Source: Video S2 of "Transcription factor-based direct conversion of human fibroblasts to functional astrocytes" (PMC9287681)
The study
The authors force human embryonic fibroblasts (HEFs) to express the transcription factors Sox9 and Nfib ("SB") from doxycycline-inducible lentiviral vectors, aiming to turn them directly into astrocytes ("induced astrocytes", iAs), and test the cells in culture.

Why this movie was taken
Astrocytes are known to respond to stimuli by regulating intracellular calcium. Live SB-infected HEFs at days 37–38 were loaded with Fluo-4, a dye that gets brighter when calcium rises, and exposed to ATP. The culture may also contain unconverted cells; no marker in the movie tells them apart. Single panel, 299 frames, false colour that appears to run from dark blue (dim) through purple to red (bright). Frame interval, moment of ATP addition and scale are not given here.

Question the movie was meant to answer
Does intracellular calcium change in these cells when ATP is applied, and if so in which cells and with what time course?

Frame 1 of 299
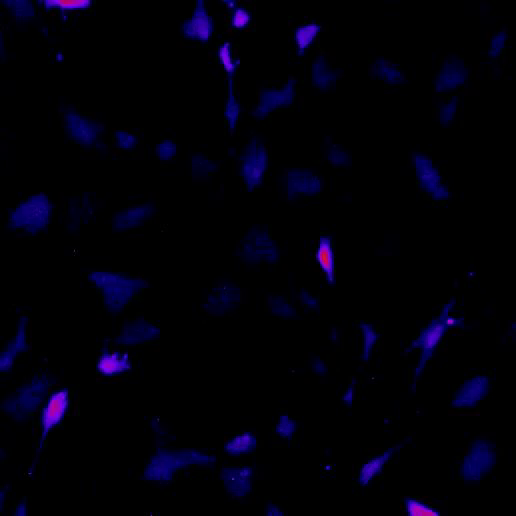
These are human embryonic fibroblasts driven by Sox9 and Nfib toward an astrocyte identity, probably mixed with cells that never converted. A resting cell keeps cytosolic calcium near 100 nM by pumping it into the endoplasmic reticulum and out across the plasma membrane. Extracellular ATP is known to activate P2Y receptors, whose Gq–phospholipase C pathway makes IP3 and opens the ER store. In cultured human fetal astrocytes, P2Y1 and P2Y2 receptors with store-operated entry account for the whole ATP signal and P2X channels add nothing detectable (PMC5601250); in rodent astrocytes P2X entry has also been proposed. Pumps then restore the baseline. The experiment asks whether these cells have that machinery working. Embryonic fibroblasts from mice also mobilise calcium through P2Y receptors (PMC4151624), so a response alone would not prove conversion; its extent and time course must be compared with the control recordings.

At this point most cells look to be at rest: broad, flat or polygonal cells spread separately across the dish give only faint Fluo-4 signal. A few compact, spindle-shaped cells, some with long thin processes, are already much brighter. They may hold higher calcium, but Fluo-4 is not ratiometric, so a thicker cell body or heavier dye loading would look the same; stressed or dying cells are another possibility. Shape does not reveal which cells converted. Each cell's change from its own baseline will be the informative measure.

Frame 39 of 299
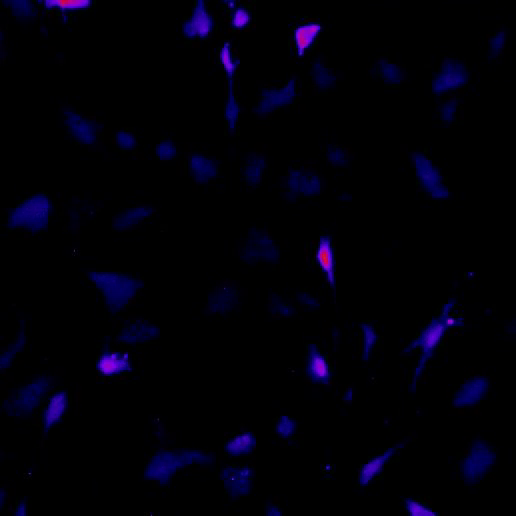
Individual cells are raising calcium one at a time, each on its own schedule. The bright central spindle cell climbs early, then sinks back to about its starting level. A branched cell above it peaks soon after and recovers. A broad neighbour to the left of these flares later and is now fading, and a previously faint cell below the spindle cell has only just lit up. The triangular cell near the top stays raised for longer. Rises are quicker than declines, which fits a burst of store release or calcium entry followed by slower pumping, though the frames cannot separate the two sources.

Most cells stay flat, and no wave spreads between neighbours. Such scattered timing suggests spontaneous activity before ATP, since bath-applied ATP would probably recruit many cells together; weak or uneven stimulation remains possible. The spindle cell at the lower left dims well below its first level, so its initial brightness partly reflected calcium rather than just thickness or dye loading.

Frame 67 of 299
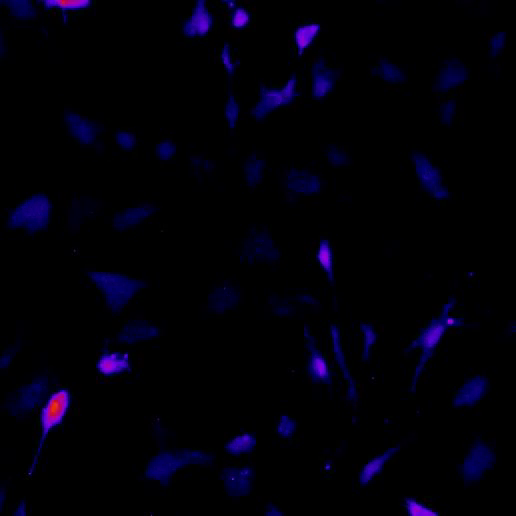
Cells keep firing separately, and several do so more than once. The branched cell near the top, which had fired and recovered before frame 39, fires again around frames 43–48. The lower-left spindle cell, bright at the start and dim by frame 39, jumps abruptly to high calcium between frames 44 and 48, and a large cell at the bottom edge jumps at nearly the same time. The lower-left spindle stays high, and its thin process lights up too. A store that refills and releases again would explain repeated firing, with continued calcium entry probably holding the plateau.

In the branched cell the lower-left end brightens first, then the whole cell within a few frames, suggesting release spreading through the cytoplasm, followed by slow decline. Its right-hand neighbour rises only around frame 67. A signal passing between them is possible, but most other nearby cells stay flat. A thin, curved process or cell beneath the central spindle cell lights up gradually along its length from about frame 54. A broad upper-right cell that had already flared twice flares briefly again near frame 56; this rise starts in its lower-left corner about three frames before the rest of the cell follows. Meanwhile the central spindle and top triangular cells decline.

With most cells still quiet, nothing yet looks like a shared ATP response.

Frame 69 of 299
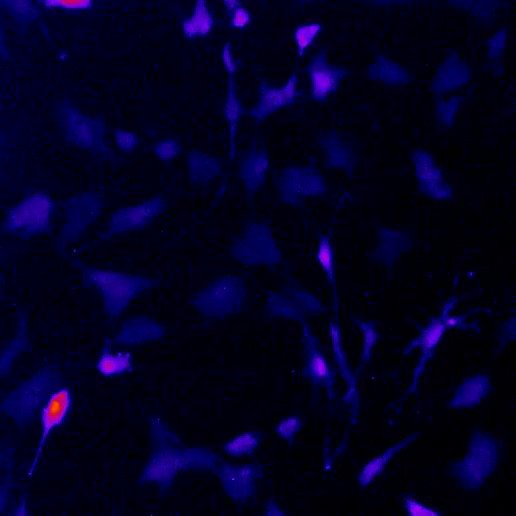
This is the first near-simultaneous change across the culture, but it cannot yet be read as a shared calcium response. Over two frames almost every cell brightens slightly, yet the cell-free spaces brighten too, most on the left. Calcium inside cells cannot directly light empty dish, so much of this is probably added background light. The empty dish lifts in the same way around frames 61–67 of both companion recordings, so the lift probably accompanies the ATP solution going in rather than anything these cells do. An early ATP response could be hidden beneath it; the test is whether individual cells now climb above the background.

The branched cell's right-hand neighbour rises more clearly, continuing a rise already under way, while the lower-left spindle cell holds its plateau.

The lift also reveals flat cell margins and fine processes previously below the display floor. The central spindle cell's own process runs down to, or across, the upper end of the thin curved process or cell beneath it, so some cells may touch. These processes did not grow in two frames, and branching alone does not prove astrocyte conversion.

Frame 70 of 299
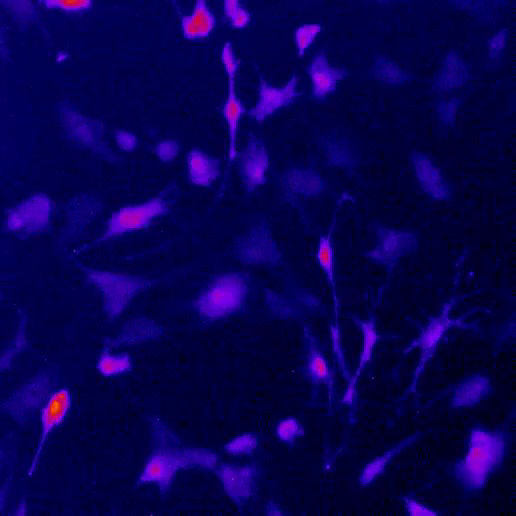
Many cells now raise calcium together, passing the test set at frame 69: within one frame they climb well above the slightly brighter empty dish. The bipolar cell near the top, the polygonal cell beside its lower tip, the elongated cell to the left, the broad oval cell near the centre and a broad lower-right cell all jump. They are far apart with quiet cells between them, so a shared stimulus, probably ATP, explains the timing better than a signal passed cell to cell. Such a fast onset fits P2Y-driven store release, P2X entry or both.

The response is selective. The large triangular cell on the left, a flat central cell and the branched cell at the lower right barely change, perhaps through fewer receptors, less filled stores or a longer delay. The lower-left spindle cell simply holds its earlier plateau. Both broad and slender cells respond, so shape does not predict responsiveness, and the response does not identify converted cells.

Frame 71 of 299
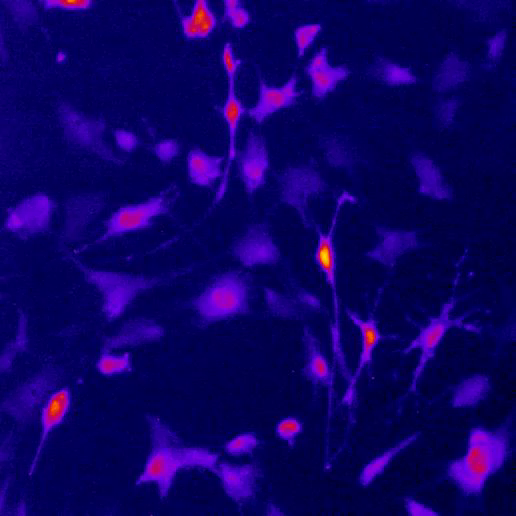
The ATP-like response is still recruiting cells, and the late arrivals show that some cells were delayed rather than unresponsive. The flat central cell and the branched cell at the lower right, which barely changed at frame 70, now rise, so delay explains them better than missing receptors or empty stores. A previously faint cell at the upper right joins them, while the empty dish does not brighten to match. The delays could reflect ATP arriving unevenly or slower IP3 build-up to the release threshold.

The strongest climbs are in the central spindle cell and the slender cell to its lower right. The spindle cell had already fired and recovered, so its stores had probably refilled, unless calcium entry carries this rise. Thin processes of the spindle and bipolar cells brighten with their bodies, so calcium probably rises there too.

The elongated cell on the left has nearly levelled off, and the large triangular cell and several faint cells on the right still change little.

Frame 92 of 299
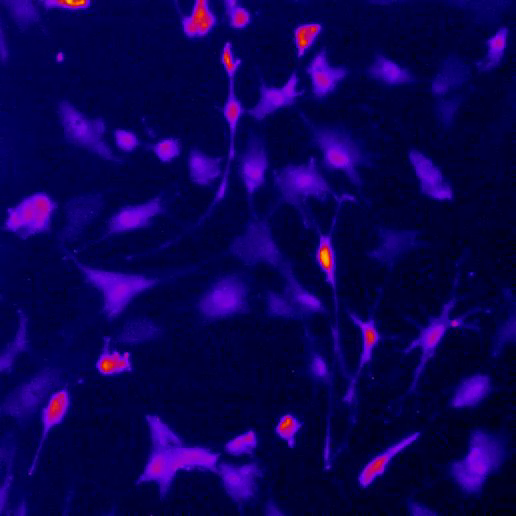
The shared response has now reached most cells, and they separate by how long they keep calcium high. Several apparent non-responders were only late: the oval cell to the right of centre and the broad left-edge cell jump by frame 75, and two broad cells above the central spindle cell rise over the next few frames. The large triangular cell climbs more slowly, but by about frame 80 it is still well above its starting level. The faint cell right of the spindle rose with the early group at frames 70–71 and is already fading. Only a few stay at the background lift, such as two cells at the upper right; the broader of these fired spontaneously before, so it has working stores but gives little response to this stimulus.

Early responders are recovering. The polygonal, elongated left and broad oval cells fade, and the broad lower-right cell and the oval cell right of centre follow, as expected if pumps outpace a finite store release. The central spindle, top triangular and elongated lower-right cells stay high, probably through continued calcium entry or repeated release. The compact lower-left cell climbs slowly throughout and is still rising at frame 92, so its signal may be secondary.

Empty dish has darkened slightly while these cells remain bright, supporting a real calcium rise beneath the earlier background lift. Both broad and slender cells sustain it, so duration does not identify converted cells.

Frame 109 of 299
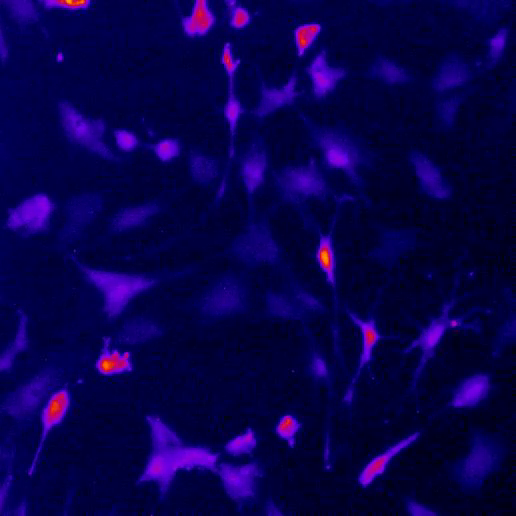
The culture is mainly clearing calcium, at different rates in different cells. The polygonal, elongated left and broad oval cells keep fading gradually, while the flat central cell and the oval cell to the right of centre are near the end of a fall that began around frame 75, as expected when pumps outpace release. Dye bleaching is a poor general explanation, because the two compact cells at the upper left and the top triangular cell fall only a little and the lower-left spindle rises slightly under the same light.

The bipolar cell dims, and its far process almost vanishes while its body stays visible. The central spindle's lower process also fades beneath a bright body. Thin processes may clear calcium faster through their large surface relative to volume, or simply drop below the display floor first.

The broad upper-right cell, which barely answered the shared stimulus, instead fires alone between frames 92 and 95, then dims through frame 109. The rise starts in its lower-left corner and crosses the cell in about two frames, as its earlier flare did. Release therefore probably begins at a favoured site. The event resembles the earlier asynchronous firing, though a very late ATP response is possible.

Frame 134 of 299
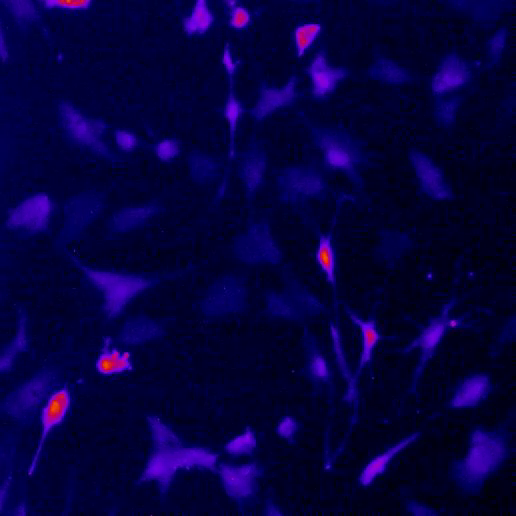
Calcium clearance still dominates, but separate cells and one thin process are now firing again. The branched cell near the top, which fired repeatedly before the shared response, gives a small rise around frames 115–119. The broad lower-right cell and the broad upper-right cell rise between about frames 121 and 131, far apart while most others fade. The lower-right cell responded strongly at frame 70, so its store has probably refilled and released again; residual ATP could help. The upper-right cell starts from its lower-left corner once more, about 34 frames after its previous rise, so spontaneous cycling is likely there.

A thin curved process running beneath the central spindle cell, past the slender cell's foot, lights up over the same frames, first near that foot and then along its length toward the spindle. The spindle body dims slightly meanwhile, so calcium there seems controlled locally. The structure may instead be a separate, very thin cell that the spindle's own straight process merely crosses.

The compact cell at lower centre drops sharply around frames 114–126 after a long plateau, suggesting that its calcium entry or release shut off. The elongated lower-right cell declines gradually, while the lower-left spindle holds.

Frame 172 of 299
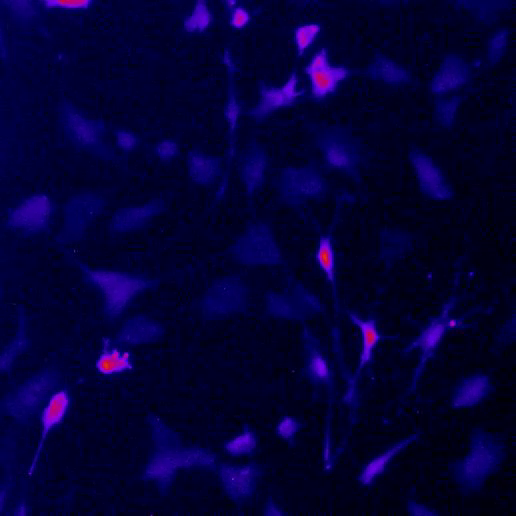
Most cells keep returning toward low calcium while a minority fire again, now mainly as scattered single-cell events. The compact lower-left cell rises again around frames 137–146, to slightly more than it reached after the shared response, before declining. The branched cell near the top is faint until frame 148, then jumps by frame 154, again from its lower-left end, and declines slowly, so its store has probably refilled. Its right-hand neighbour climbs more gradually, peaks near frame 165 and stays high. It begins rising before the jump, which weakens the idea that the branched cell triggers it; shared local ATP or weak coupling remains possible.

The polygonal cell flashes around frame 147, falls, and rises weakly again near frame 170, suggesting repeated release. The cell to its right also rises briefly, a bottom-edge cell flares near frame 140, and the broad upper-right cell fires near frame 160. Residual ATP or resumed spontaneous activity could drive these events.

The thin curved process beneath the central spindle darkens, while the tip of the spindle's own straight process brightens around frames 150–160 as its body slowly dims, so the two structures behave independently. The lower-left spindle and top triangular cells now dim too, so some bleaching is harder to exclude.

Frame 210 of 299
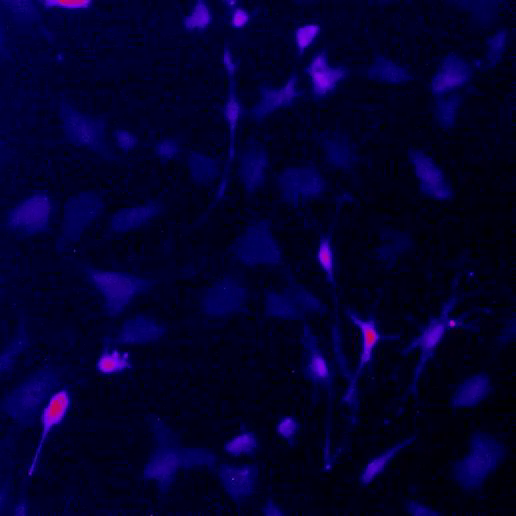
Calcium is still falling in most cells, but a few keep releasing it, sometimes in only one part of the cell. The elongated cell at the right rises by frame 178, most strongly at its lower end, and then fades over the next 20–30 frames. Clustered IP3 receptors or calcium entry there could explain this; a thicker end would exaggerate it. The broad upper-right cell flares near frame 204, again starting about three frames earlier in its lower-left corner, and is already dimming, while the bipolar cell only begins to climb and its far process becomes easier to see, so that process had not been lost.

The thin curved process beneath the central spindle brightens from about frame 174, first near the slender cell's foot, peaks near 184 and fades by 204 while the spindle body declines throughout. It comes about 54 frames after the previous peak. This repeat supports local control, or a separate thin cell with its own slow rhythm.

The lower-left spindle dims by frame 183 but is bright again by 191, so bleaching cannot explain its dip; fluctuating entry or repeated release fits better. Bleaching may still contribute to the gradual fade of the branched cell and its right-hand neighbour. With no shared rise, residual ATP and spontaneous activity remain indistinguishable.

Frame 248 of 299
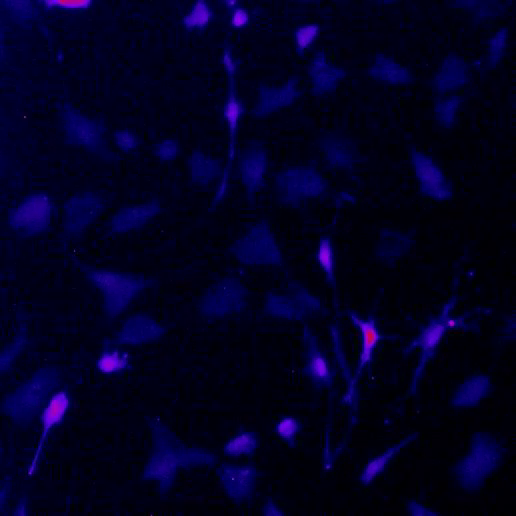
The culture is now mostly quiet: earlier firing cells finish clearing calcium and no widespread rise recruits new ones. The broad upper-right cell is back near its neighbours' faint level by about frame 220, the branched cell near the top by about 223, and the branched cell's right-hand neighbour only by about 235. This spread probably reflects differences in when release or entry stops and how fast pumps work. Both slow faders level off once faint while most cells keep their signal, so bleaching explains little of their decline.

Local activity persists. The lower-left spindle drops between frames 216 and 240, then partly rebounds by 248, again fitting fluctuating entry or release. The bipolar cell jumps between frames 210 and 217, peaks near 223 and then eases, though it remains above its earlier level. The small cell just above it rises and falls weakly over the same frames, so a shared local signal is possible. The thin curved process beneath the central spindle brightens again, peaking near frame 227 while the spindle body does not rise, so it acts independently of that body, or belongs to another cell. This is its third separate rise, 42 frames after the last, which looks more like slow cycling than chance. None of this distinguishes residual ATP from spontaneous activity.

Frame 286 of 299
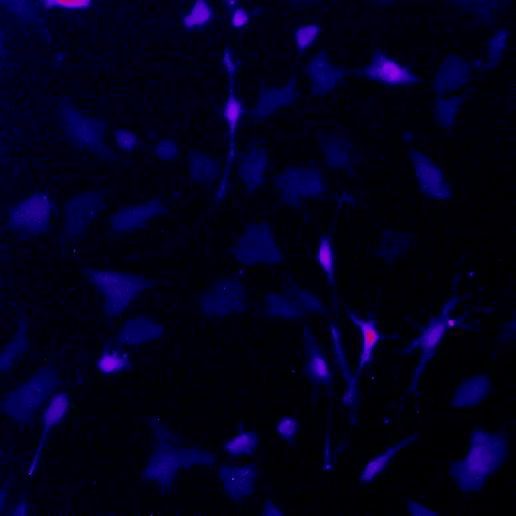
Long after the shared response, single cells can still raise calcium strongly on their own. The polygonal upper-right cell, just beyond the branched cell's right-hand neighbour, goes from faint to bright between frames 256 and 260. It dips slightly, climbs higher by 273 and begins to fall by 286, which suggests repeated release or release followed by entry. Its tapering ends light up with the body, but its neighbours stay faint, so neither a spreading wave nor a new shared stimulus fits. So large a rise this late means its dye still reports well and it still has releasable or entering calcium.

The broad lower-right cell rises more gradually from about frame 268, peaks near 279 and is easing but still raised at 286. This follows its responses near frames 70 and 121–131, supporting store refilling.

The thin curved process beneath the central spindle rises again, weakly, near frame 280, about 53 frames after its last peak, so it keeps a slow and fairly regular rhythm. The broad upper-right cell gives only a weak event near frame 255.

The lower-left spindle reaches a brief second high near frame 258, then drops by 273 and stays lower, as though entry or release weakened. Most other cells hold steady. Residual ATP and spontaneous activity remain equally possible.

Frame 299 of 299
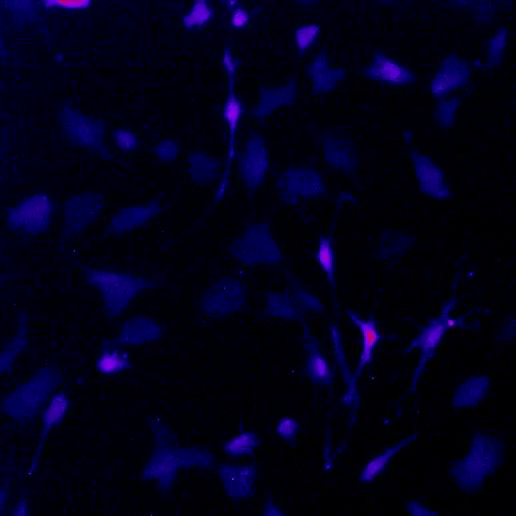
The broad upper-right cell begins another calcium rise at one end: its lower-left corner brightens at frame 290, then most of the cell by 293. That corner stays brightest as the signal eases by 299. The same corner led by about two to four frames in its earlier rises, before as well as after the shared response. This order suggests a fixed release site whose calcium or IP3 recruits stores across the cytoplasm. The corner faces the tip of the polygonal cell that fired recently, but the cell fired the same way when that neighbour was quiet, so a signal from the neighbour is not needed to explain it.

The polygonal and broad lower-right cells meanwhile clear calcium, as does the thin curved process beneath the central spindle, whose body holds steady.

Overall, calcium does change: many separated cells rise together from frame 70, others join late, and recovery varies. Scattered firing before and after means not every rise reflects ATP. Broad and slender cells both respond, so this movie alone cannot show which converted; a marker is needed.

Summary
Resting cells keep cytosolic calcium low with pumps; release from the ER or entry through channels raises it, and Fluo-4 reports the change. From frame 1 to about 67, single cells rose and recovered on separate schedules, some repeatedly, while most stayed quiet. At frame 69 cells and empty dish brightened together, so that step is not clean evidence of calcium. At frame 70 widely separated cells climbed above the background, and most had peaked by about frame 83; a few compact cells climbed more slowly. ATP acting on purinergic receptors is the likely cause, with differing delays perhaps reflecting uneven arrival or receptor number. In human fetal astrocytes such signals come from P2Y receptors, store release and store-operated entry (PMC5601250); this movie does not test the route. Roughly half of the cells followed had lost half their rise by frame 110 as pumps outpaced release; others took much longer, probably through continued entry or repeated release. Scattered cells fired alone from frame 92, and earlier responders fired again from about frame 121, suggesting refilled stores. By frame 299 most cells were dim, but a few remained raised or had recently fired.

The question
Yes for the culture, only partly for cell identity. Calcium rises in most visible cells, broad and slender, beginning at frame 70. Counting cells that climb clearly beyond the lift shared with the empty dish gives about 48 of 62 here. The same measure gives about 2 of 74 and 14 of 76 in the two companion recordings, which in file order are control fibroblasts and fetal astrocytes. The counts depend on the threshold, but the ranking does not change with a stricter or looser one except that weak responders move. All three recordings show the empty-dish lift at a similar time, so it probably marks the ATP addition; because few fibroblasts then respond, the addition itself is unlikely to explain the rises here. Earlier asynchronous firing means not every rise is ATP-driven. Some rises fade by frame 110, others last much longer, and a few cells change little. Time is known only in frames. The movie cannot tell which responders are converted cells; that needs a marker.

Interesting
1. The slender cell at the lower right of the central spindle is dim at frame 69, jumps at frames 70–71, is high at 109, and is still high at 210 and 299, after most cells have recovered. This could mean sustained entry, weak clearance or injury. The persistence is clear, the cause uncertain. Removing external calcium, washing out ATP and adding a death dye would test it.

2. The thin curved process or cell beneath the central spindle brightens with the shared response, then peaks again near frames 131, 185, 227 and 280, 42–54 frames apart, while the spindle body shows no matching rises. A slow oscillation left running by ATP, or one present anyway, would explain this. The repeats are clear, but their cause is not. A longer baseline, ATP washout and a membrane label would test this and show which cell owns the structure.

3. The broad upper-right cell barely joins the shared response, yet fires on its own before and after it, and each measured rise starts in the same lower-left corner two to four frames before the rest of the cell. A fixed release site is likely, though thickness could exaggerate the corner. Faster ratiometric imaging with IP3-receptor block, then staining the same cells for GFAP and Sox9, would test the mechanism and link it to identity.

